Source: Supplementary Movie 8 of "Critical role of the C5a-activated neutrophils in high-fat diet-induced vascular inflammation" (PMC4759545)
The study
The authors feed mice a high-fat diet (1.25% cholesterol, 20% fat) or normal chow, film the femoral artery in living, anaesthetised, ventilated animals by intravital fluorescence microscopy, and test what affects leukocyte behaviour at the vessel surface.

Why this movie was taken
It is the normal-chow control for a matching movie of a mouse on high-fat diet for the same time. The animal is a wild-type C57BL/6 male put on normal chow at 7 weeks of age and filmed after 8 weeks. Rhodamine 6G, a fluorescent dye, was injected into the right femoral vein to make leukocytes visible; the left femoral artery was viewed at the level of the epigastric branch with a 20x water immersion objective. Single greyscale panel. The methods give 1 min at 5 frames per second, but this file has 60 frames, so the real frame interval is unsure. No clock or scale bar is printed.

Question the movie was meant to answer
Do leukocytes roll along or adhere to the femoral artery surface in a mouse fed normal chow for 8 weeks, and how does this compare with a mouse fed high-fat diet?

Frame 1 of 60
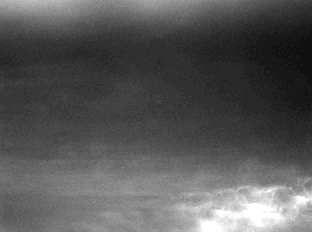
The femoral artery of this chow-fed mouse probably fills the broad dark band across the field, carrying fast, pulsatile blood past a wall of endothelium, smooth muscle and adventitia. Rhodamine 6G is a cationic dye that collects in mitochondria, so it marks leukocytes and platelets, while red cells take up little and absorb light; wall and surrounding cells can also take it up. The brightest tissue, along one flank of the vessel, is a cluster of rounded, dim profiles with bright rims, most likely perivascular fat cells whose unstained lipid droplets push dye-loaded cytoplasm to the edge, perhaps with capillaries between them.

In other work, resting arterial endothelium displays little P-selectin, E-selectin or VCAM-1, and high shear shortens any contact, so leukocytes seldom tether. Inflammatory activation raises these molecules, allowing selectin-mediated rolling and then integrin-mediated arrest. The experiment asks whether eight weeks of normal chow leaves the surface in that quiet state, as the baseline for high-fat feeding.

At this moment the artery appears quiet: no discrete, leukocyte-sized bright bodies stand out against the vessel, only diffuse haze. One still cannot exclude rolling, and free-flowing cells would probably blur away during the exposure.

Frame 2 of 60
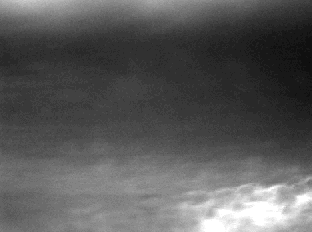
The artery and its surrounding tissue moved as a unit over this interval, while no leukocyte can be seen engaging the wall. The probable fat cells shifted slightly, mainly along the vessel, and their thin dye-loaded rims smeared while the cluster kept its arrangement. That pattern fits mechanical displacement by the arterial pulse, the ventilator or both, with some loss of focus, rather than cells changing shape. An anaesthetised mouse heart commonly beats several times a second, so at the stated 5 frames per second one interval could span more than a beat, and these two frames cannot separate the sources.

This motion matters for judging adhesion: an arrested leukocyte would ride with the wall, whereas a rolling one would advance relative to it. Most faint patches beside the fat moved roughly with it, so they are probably fixed tissue. One soft patch just beyond the fat seems to have slid much farther along the flank, away from the fat, and changed shape; it may be dye-loaded cells passing out of focus, but two frames are too few to be sure. No compact bright cell appears over the artery, consistent with a quiet endothelium, though blur could hide a dim one.

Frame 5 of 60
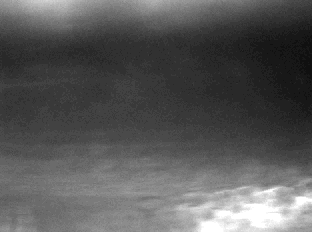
Dye-loaded material, probably leukocytes out of focus, travelled along the fat-bearing flank, while no leukocyte can be seen taking hold of the artery's wall. A broad soft patch lay partway along the flank at frame 3, was farther from the fat and brighter at frame 4, and at frame 5 lay ragged at the field's edge. The probable fat cells only went out of focus and came back, ending with the same rims and neighbours, so pulse or ventilation with elastic recoil can explain their motion but not the patch's steady advance. The patch is much larger than a single cell and lies outside the dark band. It could be a cluster in a neighbouring vessel, or cells drifting in the fluid over the exposed tissue.

A faint axial streak over the artery could be a fast leukocyte drawn out during the exposure, but a similar line lay there earlier, so a wall fibre or fold is at least as likely. The lack of a compact cell that persists or advances step by step over the artery still fits a poorly adhesive endothelium, although so short a sample cannot exclude rare contacts.

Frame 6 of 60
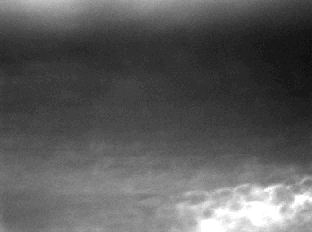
The artery and its perivascular tissue have come to a relatively still phase of their movement cycle, and the wall still holds no visible leukocyte. The probable fat cells, drawn out along the vessel a frame ago, are again rounded profiles with thin dye-loaded rims in the same arrangement. This recovery within one frame supports passive displacement and elastic recoil, probably driven by pulse or ventilation, with motion blur producing the elongated shapes.

The faint axial streak over the artery is no longer distinct, although the neighbouring tissue is sharper. That weakens my earlier preference for a wall fibre: a fast-flowing leukocyte is now somewhat more plausible, but a fold leaving focus would also vanish. The ragged patch near the far end of the fat-bearing flank has gone too, so it gives no evidence of lasting adhesion. Even in this steadier view no compact bright cell sits on the vessel, which modestly strengthens the case for a quiet endothelium, at least in the focal plane.

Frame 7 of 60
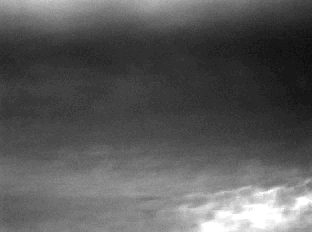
The artery's surroundings have left the brief still phase and entered another stroke of the movement cycle, with no leukocyte visibly tethering. The probable fat cells have shifted slightly away from the vessel's midline, and their rounded rims are again drawn out along its axis, yet each keeps its neighbours. Rapid motion during the exposure explains this better than real stretching of the cells. Distension of the artery by a pulse could push this flank outward, but the whole preparation sliding is equally possible, since the opposite flank is too blurred to show whether the vessel widened.

The faint patches between the fat and the dark band shifted in the same direction by a similar amount, which supports their being fixed wall or perivascular tissue rather than rolling cells. No compact bright body advances relative to them. This agrees with a poorly adhesive endothelium, but a smeared frame adds little evidence against brief or dim contacts.

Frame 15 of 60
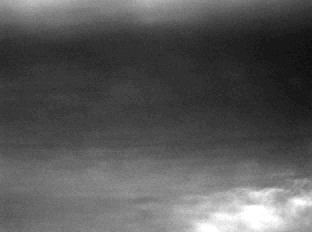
The artery and its surroundings kept up their small reversible movements on top of a slow slide away from the vessel's midline, and the plane in focus has shifted through the perivascular tissue, with no leukocyte visibly rolling. The probable fat cells lost their crisp thin rims within a few frames and stayed softer, while a fine, dye-loaded meshwork became visible beside them and remained. A slow change in tissue height, perhaps from ventilation or vessel tone, explains both better than cells changing or arriving. The meshwork lies at the opposite end of the flank from the ragged patch I noted earlier, so it says nothing about that patch. Faint, soft patches again lay near the far end of the flank at frames 8 and 9, and others moved along it from about frame 12, so weak traffic probably continued there.

Over the dark band, broad faint patches persist and shift roughly with the tissue, as fixed wall features would. A very dim spot near the field's edge, level with the fat, does the same. An arrested leukocyte would also ride with the wall, so that spot stays ambiguous, but nothing advances stepwise along the arterial surface. Visible rolling is still absent, as expected of a quiet endothelium.

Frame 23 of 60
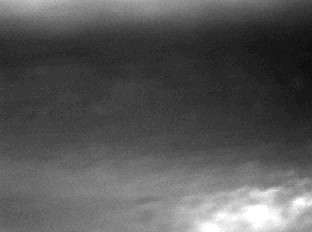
The artery and its perivascular tissue kept cycling through small displacements about the same resting position, and no leukocyte visibly rolled or newly arrested. The dye-loaded meshwork beside the probable fat cells smeared along the vessel, sharpened, then blurred again with its arrangement intact, so the tissue is still being moved passively. The softer focus on the fat has persisted through several of these movements. That makes my earlier suggestion of ventilation less likely, since breathing should reverse; a lasting change in vessel tone, tissue settling or refocusing by the operator fits better.

Faint axial streaks came and went over the artery. They were strongest at frame 18, when the fat was also smeared, which blurred wall features could explain, but they did not follow the smearing consistently, so fast leukocytes remain possible. The very dim spot level with the fat remains in place relative to the tissue, compatible with a fixed wall feature or one arrested cell. This longer absence of stepwise movement modestly strengthens the case for low endothelial adhesiveness on chow, although dim or brief contacts could still be missed.

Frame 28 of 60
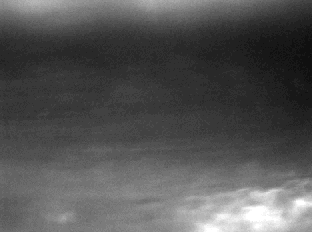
Two dye-loaded bodies travelled along the fat-bearing flank, brighter than the soft patch that passed there at frames 3 to 5 and again with motion that the tissue cannot explain. A bright, ragged patch with a dimmer companion appeared beside the probable fat cells at frame 26, and both lay clearly farther from the fat a frame later. By frame 28 one distinct patch lay about where the trailing body should be had it kept its pace, with a faint patch where the leader should be, while the fat and its meshwork barely shifted. If instead that patch is the leader, it slowed; the frames do not decide.

Rhodamine-loaded leukocytes, perhaps clustered or with platelets, are the likeliest content. They lie outside the dark band, so I would guess they are in the neighbouring femoral vein or a venule, where lower shear permits slower passage; slow movement at the artery's edge or drifting in the fluid over the tissue is also possible, because the wall is not resolved there. Nothing here requires contact with a wall. Over the artery itself, nothing visibly rolls or newly arrests.

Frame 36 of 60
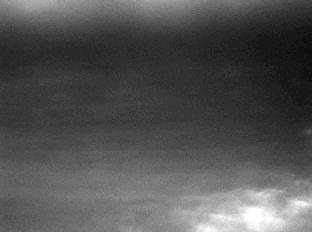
Dye-loaded cells probably kept passing along the fat-bearing flank without holding on there. The bright patch of frame 28 had been replaced at frame 29 by a soft one near the field's edge, about as far on as steady travel would carry it. A second group appeared beside the fat at frame 30 and moved away from it through frames 31 and 32, leaving faint patches near the field's edge at 33; another faint one lies near the fat now. Successive groups of leukocytes carried by slow flow, in a neighbouring vein or venule or in fluid over the tissue, fit this better than arrest or tissue passing through focus.

A small, compact bright body has just appeared over the dark band at the field's edge, level with the probable fat cells. The tissue's small movements continued without bringing it in earlier, so it is the best candidate yet for a leukocyte at the arterial surface. One frame cannot distinguish rolling, arrest or passage, or a structure entering from outside the field. Elsewhere over the artery, nothing visibly rolls or newly arrests.

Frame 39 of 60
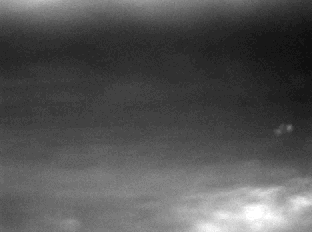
A dye-loaded cell, most likely a leukocyte, is now rolling slowly along what appears to be the artery's surface, the first convincing rolling over the dark band. The body that entered at the field's edge advanced along the vessel axis in uneven steps, of about one to two of its own widths per frame, while the fat moved little. That rules out firm arrest and simple tissue motion; a freely flowing arterial cell should cross or blur within a frame. Brief bonds, probably selectin–ligand pairs that form and break under shear, would explain such halting progress.

The single body became lopsided at frame 38, and by frame 39 a dimmer body lay ahead of a brighter one. They could be two loosely associated leukocytes separating, or a leukocyte with platelets. So chow-fed endothelium is not wholly non-adhesive, though contacts look rare.

The earlier flank bodies also moved away from the fat, in this same direction, which weakens my femoral vein guess, since paired artery and vein normally flow oppositely.

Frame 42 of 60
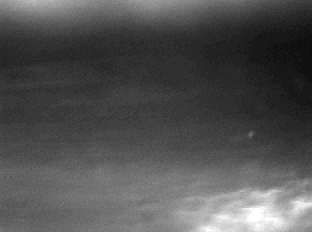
Two dye-loaded cells, probably leukocytes, are rolling in tandem along the artery's apparent surface without arresting. From frame 39 to 41 both advanced by more than a body width per frame while the fat stayed nearly still. These steps are steadier than before, so bonds are probably forming and breaking at a roughly balanced rate. Their spacing and relative alignment changed, so they are more likely separate cells than one rigid aggregate.

At frame 42 only one compact body remains. It lies where the trailing cell should be at its established pace, with a faint smudge ahead where the leader should be. The leader probably left focus or lifted off the wall, though the leader stalling as its follower vanished is not excluded.

Farther along the fat-bearing flank, a blurred body moved the same way, faster, between frames 39 and 40 and had gone by 41. This further weakens the femoral vein idea, though a parallel vessel remains possible.

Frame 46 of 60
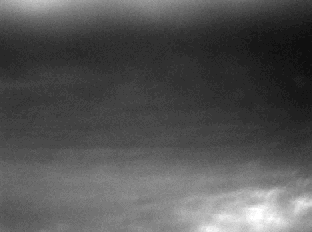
The remaining leukocyte most likely let go of the artery's apparent surface, ending this rolling episode without arrest. It disappeared between frames 42 and 43 although the probable fat cells stayed about as well focused, and it did not return at frame 44, when their rims were sharper. Detachment therefore fits better than loss of focus, though the cell could have moved to another depth around the curved wall. Probably too few new bonds formed at its leading edge to replace those breaking under shear, as expected where selectin is sparse.

At frame 45 a broader, drawn-out body appeared over the dark band, much farther along in the rolling direction and nearer the vessel's midline, and had gone a frame later. It is probably a leukocyte passing quickly near the wall, or touching it briefly. It could be a detached roller, but nothing tracks between them. Contact on chow so far looks real but transient.

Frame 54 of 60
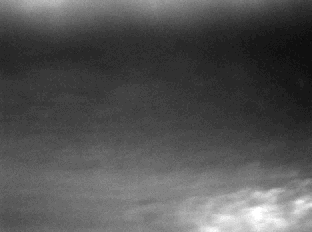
The chow-fed artery has returned to its near-quiet state, while another group of dye-loaded cells probably passed along the fat-bearing flank. No compact leukocyte rolled or newly arrested over the dark band after the earlier pair was lost from view. Those cells left no visible follower, which fits an endothelium with too few adhesion molecules to sustain contact, although a short gap could also be chance.

On the flank, soft patches beyond the fat at frame 47 moved farther from it in each frame and had reached the field's edge by 51, in the direction of the earlier flank bodies and rollers. This repeated passage without holding supports slow transport beside or above the artery rather than adhesion.

Fast-flowing leukocytes probably account for some of the faint axial streaks that came and went over the artery, notably at frames 49 and 53. The fat was no more smeared then than at frame 54, when the streaks were weaker, so wall blur is a poor explanation, though folds shifting through focus are still possible.

The very dim spot level with the fat still moves only with the tissue, so a wall feature or a single arrested cell both remain possible.

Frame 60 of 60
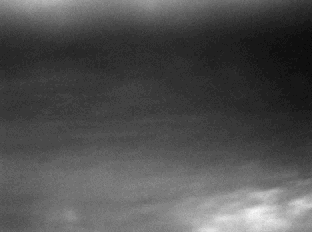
The chow-fed artery ends the recording near its quiet baseline: no leukocyte rolls or newly arrests over the dark band, while another dye-loaded body, probably a leukocyte, passes along the fat-bearing flank. A faint patch lay beyond the fat at frame 59, and by frame 60 a compact body sat farther away. If they are one cell, it moved several body widths in a frame, in the direction of the earlier rollers. The fat barely shifted and was more smeared, so tissue motion or sharper focus cannot explain it. Whether it is at the artery's edge or in a parallel vessel stays open.

Over the artery, axial streaks still come and go, probably fast leukocytes or wall folds. The very dim spot is not distinct in the smeared last frame, so its identity stays unresolved.

Overall, this endothelium probably supports rare, brief rolling without demonstrated new firm arrest, as expected if adhesion molecules are sparse. The effect of diet needs the matching high-fat movie and more animals.

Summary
In a femoral artery, flowing leukocytes stay on the wall only if endothelial adhesion molecules form bonds faster than shear breaks them. Rhodamine 6G marks leukocytes and probably the perivascular fat, whose rims serve as a positional reference. Times are frame numbers, because the interval is uncertain.

Throughout, pulse or ventilation probably moved artery and fat back and forth, over a slow slide away from the vessel's midline. Soft dye-loaded bodies, probably leukocytes, passed along the fat-bearing flank in repeated groups, clearest at frames 3–5, 26–29, 30–33, 39–40, 47–51 and 59–60. All moved away from the fat and none held on.

Over the artery, no compact cell was visible until frame 36. By frame 39 two bodies were visible, and they advanced in tandem through frame 41 while the fat barely moved. One remained at 42 and was lost by 43, most likely by detachment. Another passed briefly at 45. The artery then looked quiet, except for possible fast-flow streaks, until the end.

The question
Yes for rolling, rarely: one episode, probably of two leukocytes, at the artery's apparent surface (frames 36–42). They advanced about two body widths per frame once clear of the field's edge; for cells 8–10 µm wide this would be roughly 80–100 µm/s if the interval is 0.2 s, and less if it is longer. That slow advance argues against free arterial flow and tissue motion. No new firm adhesion was seen. One very dim spot, several times fainter than the rollers, stayed with the tissue and could be a wall feature or an arrested cell. The flank bodies cannot be assigned to the artery.

The movie alone cannot make the comparison. In the matching film of a mouse on high-fat diet for 8 weeks, compact bright bodies over the vessel number about 19 in a typical frame, and several stay in place through the recording; here most frames show none. This points to far more contact on high-fat diet. It compares one film of each kind, with different focus and brightness, so it does not give the size of the effect. In a related diet study by femoral artery imaging, a high-fat high-fructose diet raised both rolling and adherent leukocytes over chow (PMC4732655).

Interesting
First, two leukocytes probably rolled together with changing spacing. One captured cell may help another tether, or platelets may link them. I am fairly confident of the paired movement, but not of its cause, since chance could pair them. Faster imaging with platelet and neutrophil labels, with and without P-selectin or PSGL-1 blockade, would test this.

Second, the flank traffic recurs, moves the same way each time, and comes as blurred groups much larger than the rollers. A parallel small vessel, out-of-focus cells at the artery's curved edge, or cells drifting in the bathing fluid could each explain it. The shared direction with the rollers makes a paired femoral vein less likely, since it should flow oppositely. Confidence in any one is low. A plasma tracer with depth-resolved imaging would show whether they lie inside a vessel.

Third, the only compact cells over the artery, the pair and the brief passage at frame 45, came within ten frames. This could be a short local change in adhesiveness or shear, or chance in a record with so few cells. Confidence is low. Longer recordings with a known frame interval and blood flow measured alongside would show whether contacts on chow really cluster.

